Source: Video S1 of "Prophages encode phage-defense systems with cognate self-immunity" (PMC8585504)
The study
The authors study BstA, a protein encoded by BTP1, a prophage (a phage genome carried in the bacterial chromosome) of Salmonella Typhimurium strain D23580. They test whether and how BstA affects infection of the bacteria by other phages.

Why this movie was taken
It compares individual infected cells with and without working BstA. Left panel (BstA+): D23580 Δtsp-gtrAC, which makes BstA from its natural locus. Right panel (BstA-): the same strain with two stop codons in bstA. The tsp-gtrAC deletion is in both strains so that the phage can attach efficiently. Both were mixed with P22 Δc2, an obligately virulent form of phage P22, at 5 phages per cell so that most cells would be infected, incubated 10 min at 37°C, chilled, then spotted on opposite sides of one agarose pad. Phase contrast, 100X objective, 37°C, one image every 3 min; no fluorescent marker. The small cyan text in each panel appears to be a clock (hours:minutes). No labelled scale bar is visible.

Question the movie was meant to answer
What happens to individual cells after the phage is added, and does it differ between cells with and without BstA?

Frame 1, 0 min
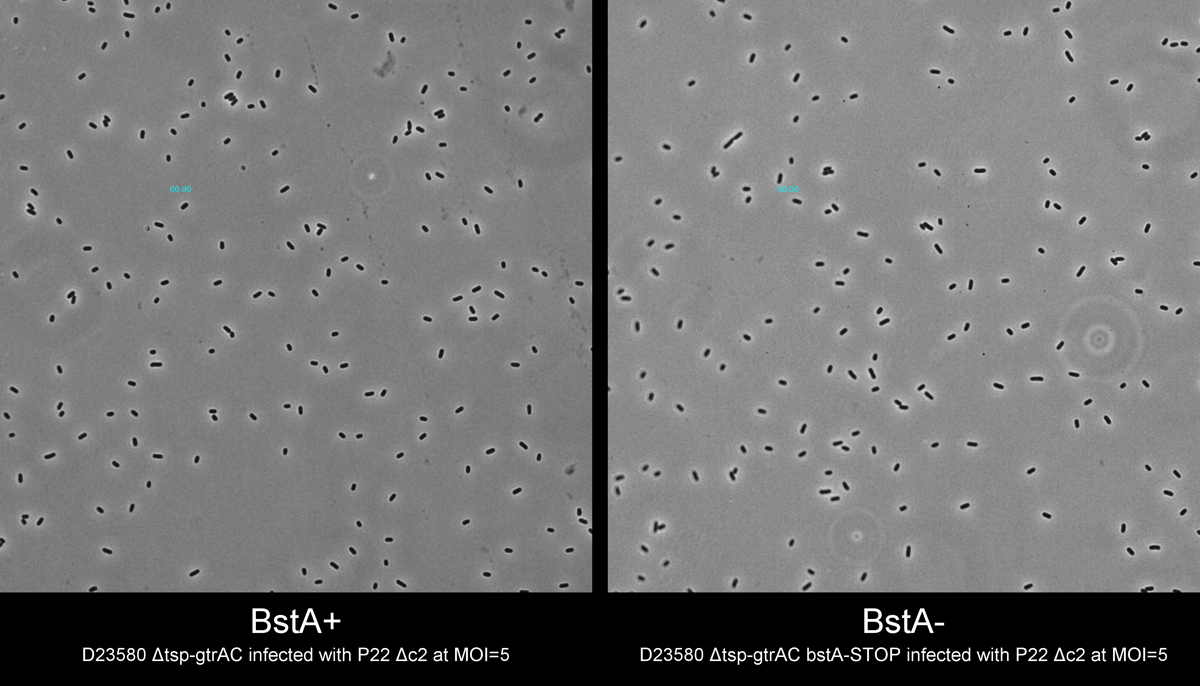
Each dark rod is a *Salmonella* cell carrying the BTP1 prophage and, most likely, an infection already under way. P22 attaches through tailspikes that bind and cleave the O-antigen of surface lipopolysaccharide. BTP1's gtrAC genes normally modify that O-antigen and hinder attachment, so their deletion leaves both strains open to the phage. After injecting its DNA, P22 Δc2 lacks the repressor needed to settle into lysogeny. In a permissive cell it is known to replicate its genome, assemble virions, then burst the envelope with its lysis proteins, usually within about an hour at 37°C. At an average of five phages per cell, random attachment would leave under 1% of cells untouched. The strains differ only in BstA, so the movie can separate possible outcomes: the cell survives and divides, it stalls, or it dies with or without bursting.

For now the two populations look alike. Nearly all cells are short, compact rods, single or in pairs, and uniformly dark in phase contrast, which indicates dense cytoplasm held in by an intact envelope. Infection itself cannot be seen, because virions and injected DNA are below what this imaging resolves. The 10 min at 37°C probably allowed adsorption and injection, and chilling then slowed development, so warming on the pad should let it proceed.

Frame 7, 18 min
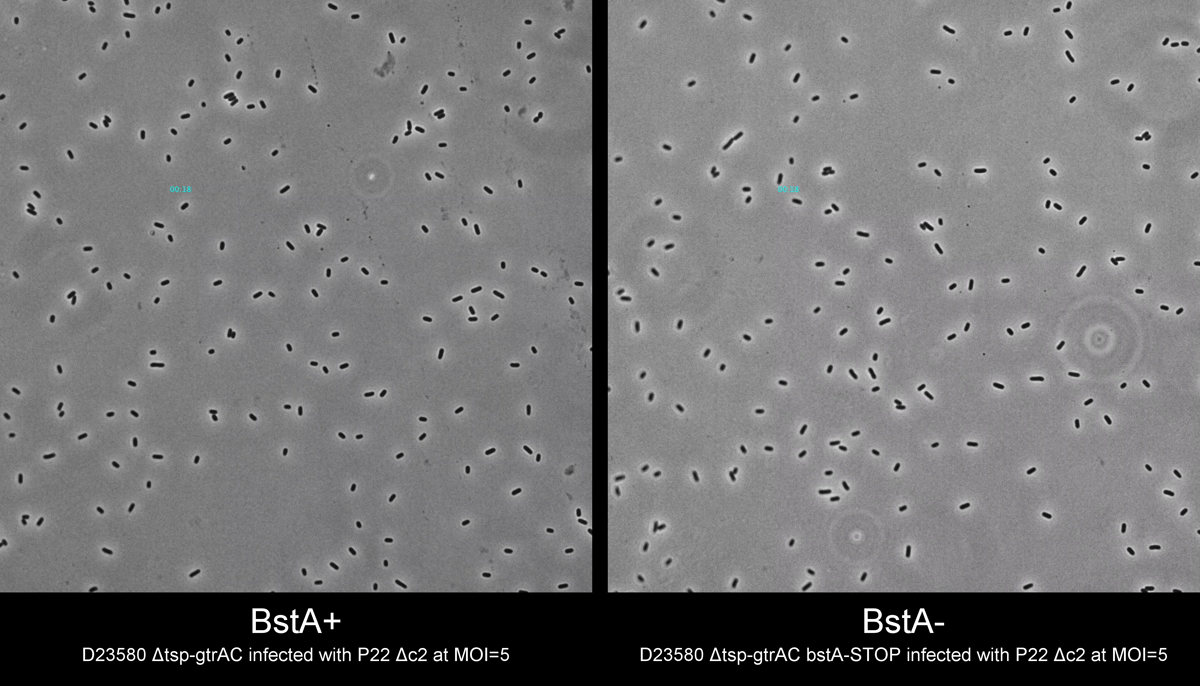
Both populations are still in a phase with no visible outcome: no cell has lysed or clearly divided by 18 min, and the rods stay dense and dark with or without BstA. Their envelopes have therefore held, and there is no sign that adsorbing several phages per cell damages them enough to burst them.

The silence fits P22's latent period, when a permissive cell would be copying phage DNA and building virions that this imaging cannot resolve. BstA could already be acting inside the BstA+ cells, but nothing yet separates the strains.

The cells are growing only slowly. The typical rod lengthens by about 5% in 18 min in both strains, close to the limit of what can be measured here, and even the fastest by under 20%. In another movie of this study, where almost all cells start uninfected, the typical cell lengthens by about a fifth in 15 min. Infection is therefore probably diverting these cells from growth, though recovery from chilling could contribute, and this movie has no uninfected control of its own.

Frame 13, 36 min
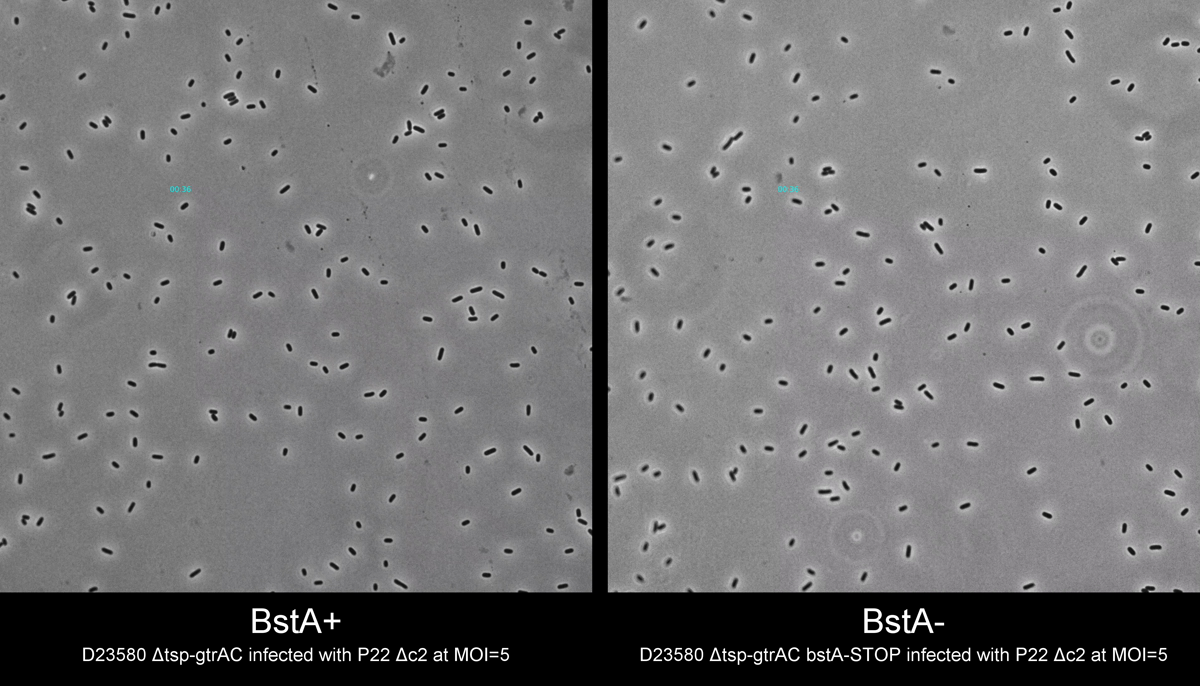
The first cells have begun to lyse, in both populations. Between 30 and 33 min three BstA- rods, two in the upper part of their field and one near its left edge, lose their dark interior and leave pale grey remnants in place. Between 33 and 36 min one BstA+ rod near the middle of its field does the same. That abrupt loss of phase density means the envelope failed and cytoplasm escaped. P22 is known to do this with a holin, which permeabilises the inner membrane at a set time, and an endolysin that then degrades the peptidoglycan. These cells have therefore probably completed the timing programme of the lytic cycle, although any released virions cannot be seen.

All other cells remain intact, as expected if adsorption and holin timing vary between cells. Three deaths against one cannot establish a difference, but the BstA+ burst shows that BstA does not always stop infection from reaching lysis.

Growth remains slow, with the typical rod only about 10% longer than at the start. A few BstA+ rods stand out as faster, lengthening by a third or more, which suggests that they are less affected by infection or escaped it. Because lysis shows that the pad supports phage development, a cold lag alone now seems a weaker explanation for the slow majority.

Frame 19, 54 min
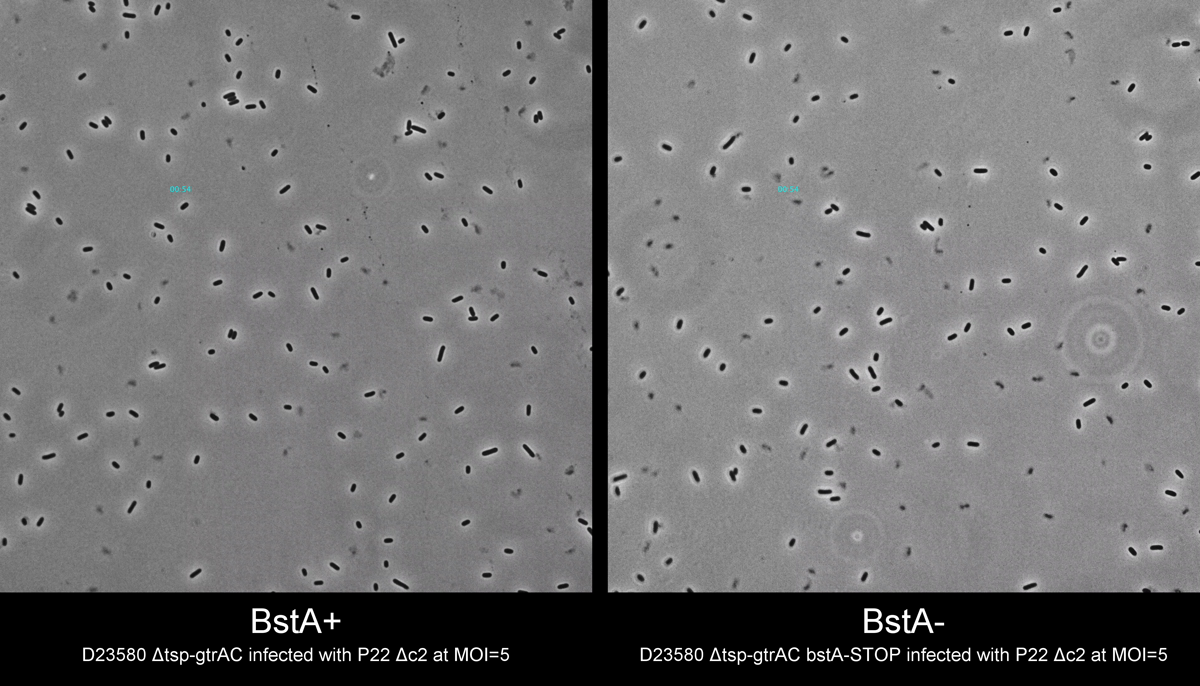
Infected cells are now lysing in both populations, so BstA is not keeping these individual cells alive. About 30% of the BstA+ rods and 40% of the BstA- rods have become pale, ragged remnants. Lysis is somewhat further on without BstA, but intact cells remain the majority in both strains.

Each cell collapses abruptly, going from dense to empty between consecutive 3 min images, while close neighbours can stay intact. That fits a holin-triggered burst timed separately in each cell, with differences in adsorption and phage development probably spreading the events out.

Lysis does not prove that a BstA+ cell released virions. BstA could act inside the cell, for example on phage DNA replication or assembly, while lysis genes are still expressed, so the cell dies with few or no progeny. That would be abortive infection, protecting neighbours rather than the infected cell. Phase contrast cannot measure burst size, so this remains a hypothesis.

A minority keep growing. Several rods in both fields are now about 1.6 to 1.8 times their starting length, and one BstA+ rod in the left half of its field divides: it bends at a mid-length constriction at 42 to 48 min, and the halves then slide alongside each other by 54 min. Its division machinery still works, so it probably had no productive infection, at least when it committed to dividing.

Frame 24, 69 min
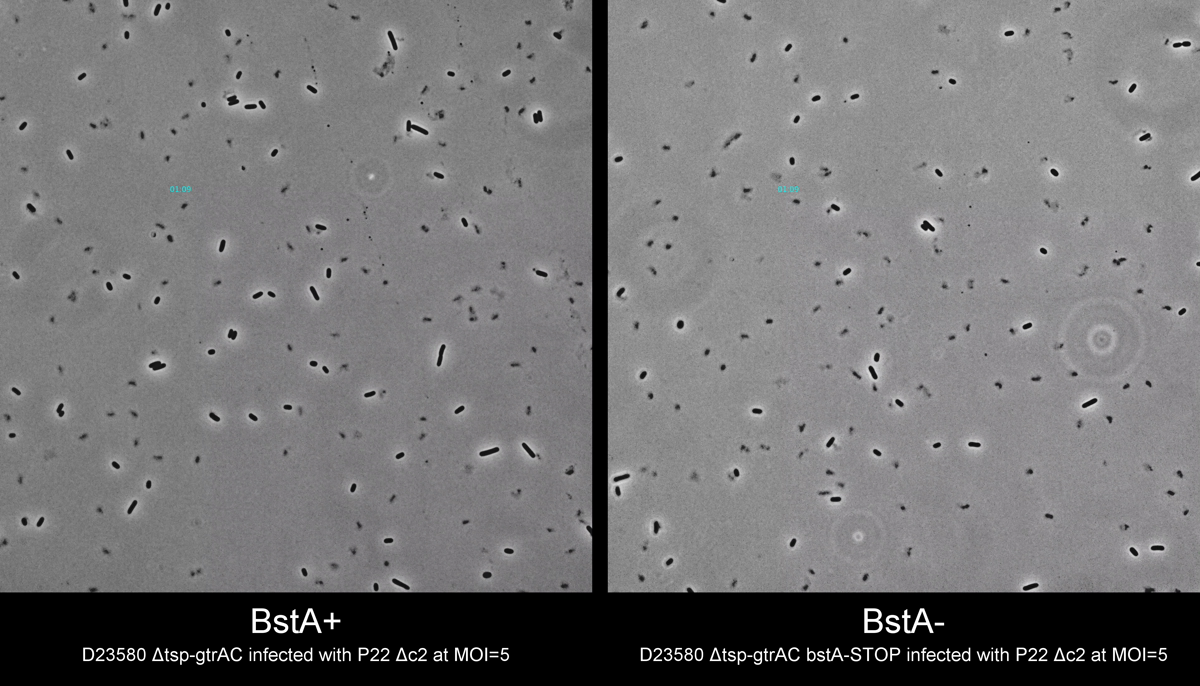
The main wave of lysis is sweeping both populations: roughly half of the rods still dense at 54 min have emptied in 15 min, with or without BstA. Ghosts now outnumber intact cells in both strains, with about 38% of BstA+ and 30% of BstA- cells still dense. Half of the BstA- cells had burst by about 57 min and half of the BstA+ cells by about 63 min. BstA therefore does not rescue most infected cells and delays their death by only a few minutes at most, a lead that could also reflect slightly earlier infection on the BstA- side.

Each rod still collapses within about one 3 min step, and touching cells often go at different times, so lysis is probably timed by holin accumulating inside each cell, not by damage spreading from a burst neighbour. In phage lambda, chance in holin accumulation and triggering is a major source of this cell-to-cell spread (PMC3166277). Most of these deaths are likely first-round infections, because phage from the earliest bursts have had little time for another cycle.

Similar lysis suggests that P22's late lysis genes are expressed despite BstA. Any block probably lies in producing virions, still untested here.

A minority of survivors are growing strongly. About a dozen BstA+ cells and a few BstA- cells have at least doubled in size, and some BstA+ rods exceed twice their starting length. They probably escaped an early productive infection. The two BstA+ sisters from the earlier division also enlarge side by side.

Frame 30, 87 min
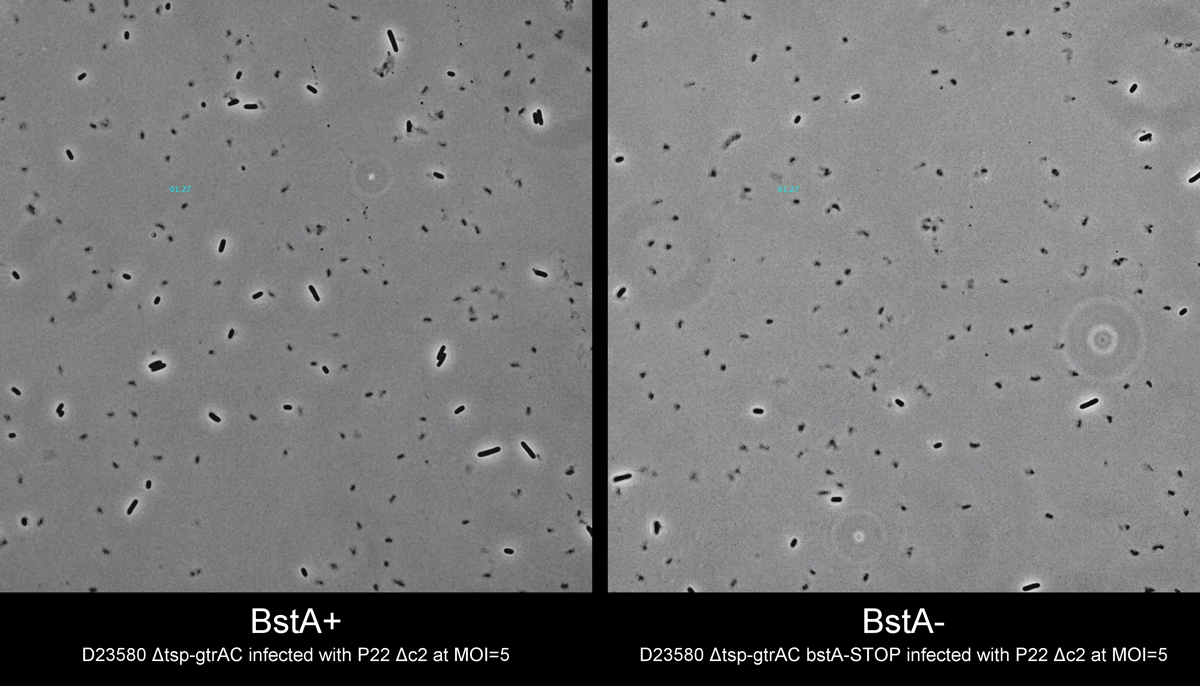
Lysis is still clearing both populations. By 87 min nearly a quarter of BstA+ cells remain dense against about a tenth without BstA, but this is one field per strain, so asynchronous infection or less complete adsorption could explain the gap as well as BstA. Many BstA+ cells still empty within a single 3 min step, so functional BstA does not prevent lysis.

A second BstA+ rod, in the right half of its field, divides after growing to more than twice its starting length: a mid-length constriction shows by about 72 to 78 min, it bends at 81 to 84 min, and its halves then slide alongside each other. Its growth and division machinery is evidently working, so it was probably uninfected or its infection failed. In the upper right of the same field, two touching rods lying side by side also keep enlarging. Long undivided rods grow in both fields, including one BstA- rod now also more than twice its starting length, so escape from early lysis is not confined to cells with BstA and a few growing cells cannot show that BstA rescued them.

In the BstA- field, a tight clump of touching cells bursts together between 84 and 87 min. They may be sisters infected at the same time. Some late lysis could now be second-round infection, since the first bursts came some 50 min ago, though the source phage cannot be traced.

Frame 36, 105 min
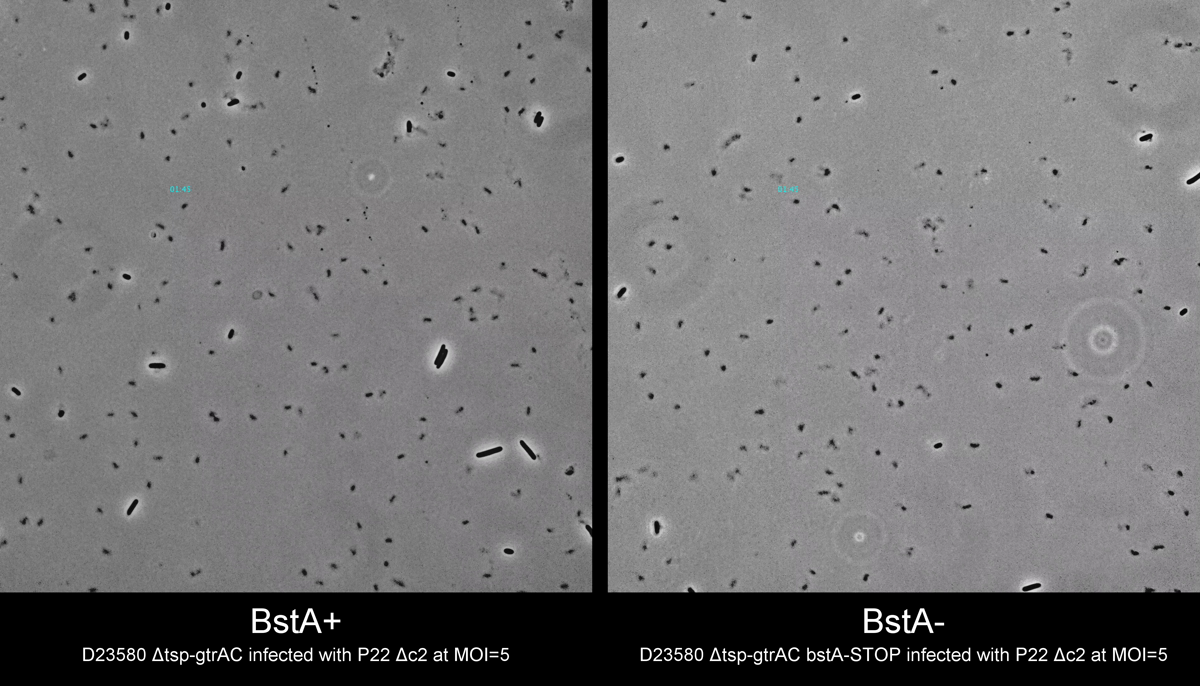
Lysis is still whittling down the remaining cells. Roughly half of the rods dense at 87 min have emptied in each strain. The BstA+ field still holds about twice as many intact cells, but that gap was already there, so this interval adds no evidence that BstA saves infected cells.

Growth does not protect either. A long BstA- rod, about two and a half times its starting length, bursts between 99 and 102 min, as does a long BstA+ rod near the top of its field. One of the two BstA+ sisters from the division near 48 min lyses in the same step, while the other stays dense, again arguing for a clock inside each cell. A cell that had grown and divided before its line burst was probably infected late, perhaps by phage released on the pad, although a slow first infection is possible.

Two BstA+ groups are proliferating. The daughters of the division near 84 min have gained nearly half their area in this interval. In the upper right cluster, one rod divides at about 93 to 96 min, then its touching neighbour lyses at 99 to 102 min, yet both daughters stay dense. They survive beside a freshly burst cell, as expected if few virions came out, but one case cannot distinguish that from chance or from infection still hidden. Virion yield remains invisible, leaving abortive infection plausible but untested.

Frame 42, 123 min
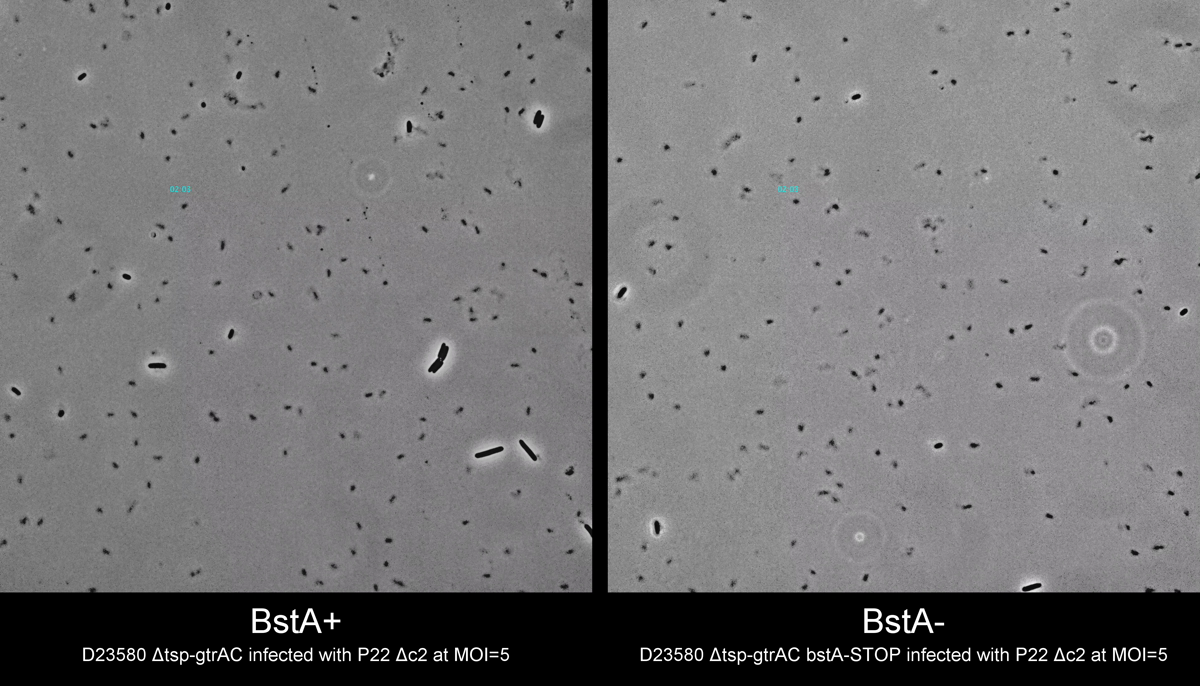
Lysis is now reaching the last holdouts: about a quarter of the remaining dense BstA+ cells and a third of the BstA- cells empty. BstA+ still has about twice as many intact cells, but with so few deaths the gap is not clearly widening. Two long BstA- rods near the right edge burst separately, at 108-111 and 111-114 min. Several BstA+ rods also collapse, including a long one in the lower left at 111-114 min and one in the upper cluster whose contents spill around it at 117-120 min. Second-round infection is plausible for these late deaths, but so is a slow first round.

The larger BstA+ lineage keeps growing and divides again: gaps open at mid-length by 114 to 117 min, about half an hour after the first division, and the group kinks there by 120 min. This supports a fast working cell cycle, so this lineage probably escaped productive infection. The pair in the upper right also enlarges after losing its neighbour. Other long BstA+ rods lengthen by only about a tenth and do not divide, so an intact envelope does not by itself mean recovery; they may be infected and slowing.

Two growing BstA+ groups in one field cannot show protection by BstA. Without virion counts, blocked progeny production remains a hypothesis.

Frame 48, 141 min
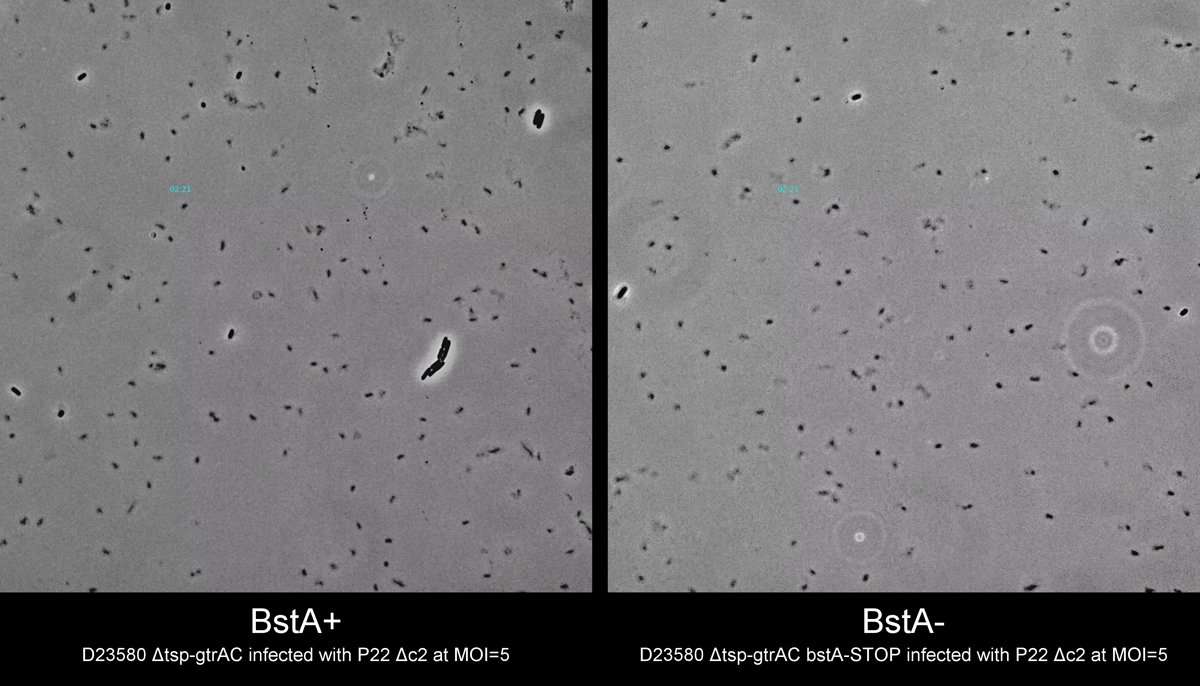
Lysis is removing many of the remaining dense cells in both populations, while two BstA+ groups keep growing. About half of the holdouts empty on each side, leaving about eight dense cells or groups with BstA and three without, so the proportional loss is again similar. The two long BstA+ rods burst separately, at 126-129 and 135-138 min. They had grown to very long rods, one about three times its starting length, without dividing, while their elongation slowed. This suggests infection that blocked division before lysis; P22 carries a kil gene, and the lambda version blocks division (PMC3961180), but no frame reports its action. The surviving BstA+ sister bursts at 138-141 min, so both cells of that division are now dead. A long BstA- rod at the field's lower edge also collapses, at 135-138 min.

The larger BstA+ lineage extends, and clear gaps now separate its rods. The upper right BstA+ cluster also enlarges. Both stay dense although neighbours have burst nearby. Few virions released from BstA+ cells would explain that, as abortive infection predicts, but so would chance escape, slow phage diffusion in agarose or phage resistance. The late BstA+ deaths could even be second-round infections, which would mean that any block is incomplete. One surviving BstA- rod at the left edge also lengthens slowly without dividing, so slow growth alone does not credit BstA.

